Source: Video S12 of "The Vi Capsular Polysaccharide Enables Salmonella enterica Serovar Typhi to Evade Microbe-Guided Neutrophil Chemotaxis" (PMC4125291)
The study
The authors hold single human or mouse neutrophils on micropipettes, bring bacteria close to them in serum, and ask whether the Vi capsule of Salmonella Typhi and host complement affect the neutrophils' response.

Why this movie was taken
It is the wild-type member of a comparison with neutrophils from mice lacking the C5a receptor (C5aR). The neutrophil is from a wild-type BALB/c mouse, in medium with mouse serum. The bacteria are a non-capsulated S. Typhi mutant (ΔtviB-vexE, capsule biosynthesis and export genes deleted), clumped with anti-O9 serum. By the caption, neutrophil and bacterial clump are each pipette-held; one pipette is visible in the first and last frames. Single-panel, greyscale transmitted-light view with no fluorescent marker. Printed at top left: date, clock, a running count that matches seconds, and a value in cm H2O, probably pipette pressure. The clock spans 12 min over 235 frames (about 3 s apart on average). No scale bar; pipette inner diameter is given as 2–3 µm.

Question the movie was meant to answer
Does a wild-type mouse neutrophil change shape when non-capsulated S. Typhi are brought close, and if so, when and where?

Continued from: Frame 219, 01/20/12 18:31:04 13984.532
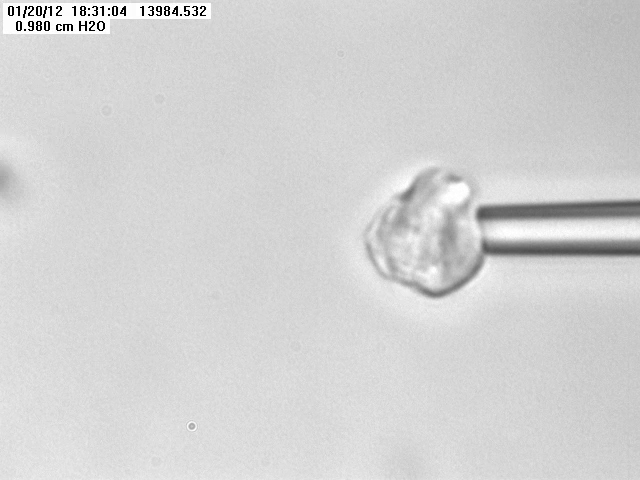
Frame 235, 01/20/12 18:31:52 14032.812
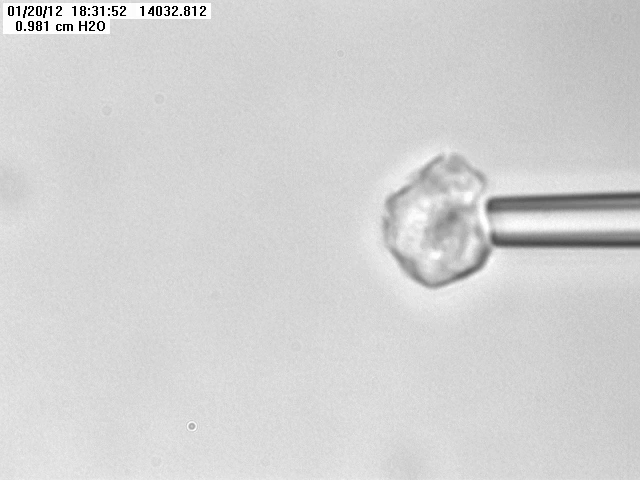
The neutrophil is gathering its engulfed cargo inward and becoming more compact, but its cortex stays active. The folded region where the bacteria entered draws back, mostly after 18:31:28, shortening the cell along the pipette axis, and no external clump is distinct. Actomyosin contraction is probably retracting the cup while membrane and actin are recycled, which strengthens the case for internalisation without proving sealing.

The bulge beside the holding pipette persists, ending with a pale, notched edge that suggests ruffling. Its bright inclusion narrows to a band by 18:31:28 and has largely faded by 18:31:37. That could be a shrinking or emptying vacuole, but a refractile cleft between bulge and body changing shape or focus fits equally well, so refractile cargo now seems less likely.

The angular outline probably reflects lingering receptor-driven activation. For the movie's question, this wild-type cell repeatedly protruded toward nearby bacteria before contact, with lags of tens of seconds to about two minutes, then apparently engulfed them. C5a dependence still rests on the C5aR-deficient comparison.

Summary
A resting neutrophil stays round because cortical tension pulls in its spare membrane. Attractant receptors probably break this symmetry by driving local Rac/Arp2/3 actin assembly. This cell was nearly round before capture (18:19:52), briefly carried one unaimed process on the pipette (18:20:09), and was smooth when bacteria entered (18:20:45). After the clump came within about a third of a cell diameter (18:22:16), a nub appeared on the facing side (18:22:49) and became a protrusion by 18:23:19. When the clump moved, that front first spread, then shrank, and another formed facing the new position (18:24:50). The second front also outgrew its source before collapsing by 18:25:50, and a third grew toward the next position by 18:27:24, becoming a broad pseudopod by 18:28:00. After one more move the facing margin formed a blunt cone (18:28:48). After likely contact (18:29:03), a lobe covered the bacteria. The neutrophil took the clump from its pipette by 18:29:40, probably through Fcγ receptors and CR3, and drew it in. By 18:31:52 it was compact, angular and still ruffled, with no distinct bacteria outside.

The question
Yes. This wild-type neutrophil changed shape on the side facing the bacteria before lasting contact, and rebuilt its front when they moved. Fronts appeared at 18:22:49–18:23:19, 18:24:35–18:24:50 and 18:27:03–18:27:36, about 0.5–2 min after each placement, close to the typical 60 s lag of single human neutrophils [PMC5445147]. The near-round cells at 18:20:57 and 18:24:20 show the contrast. When and where are clear for this one cell, although defocus blurs the first onset, a fleeting touch at 18:23:13 cannot be excluded, and early flank spikes were not aimed. It only partly shows engulfment, because overlap hides whether the cup sealed. Alone it cannot identify the attractant. In the companion C5aR-deficient movie the cell stays nearly round for over ten minutes, even with bacteria close by, yet spreads over them after contact. That supports C5aR for the response before contact and other receptors for uptake, from one cell each.

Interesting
1. The neutrophil replaces fronts rather than steering them. The first two fronts enlarged for about 10–25 s after the source left, and all three had largely collapsed by 35–55 s. A modelled C5a cloud disperses within seconds [PMC5445147], which suggests polarity that sustains itself briefly and then fades without receptor input. The clump was moved well out of range each time, so slow steering was not tested. I am fairly confident of the pattern, less of the mechanism. Image Rac or PIP3 reporters while a C5a pipette is switched between sides or moved slowly round the cell.

2. The neutrophil formed clear fronts only with bacteria within about a third of a cell diameter; at half to two-thirds it stayed quiet or made brief corners. Such corners, and a small facing point, also occur in the companion C3-deficient movie, so they are weak evidence of sensing. A threshold dose could explain the range, but waiting time is confounded with distance. Confidence is moderate. Hold clumps at fixed distances in fresh and C5-depleted serum, across many cells.

3. After uptake, the neutrophil stays angular and forms a bulge beside the holding pipette, away from the entry site. It grew after the pressure reading rose from 0.58 to 0.98 cm H2O, so displaced cytoplasm or handling competes with lingering activation. Confidence in any cause is low. Label actin and membrane, use pH-sensitive bacteria to test sealing, and hold pressure constant.

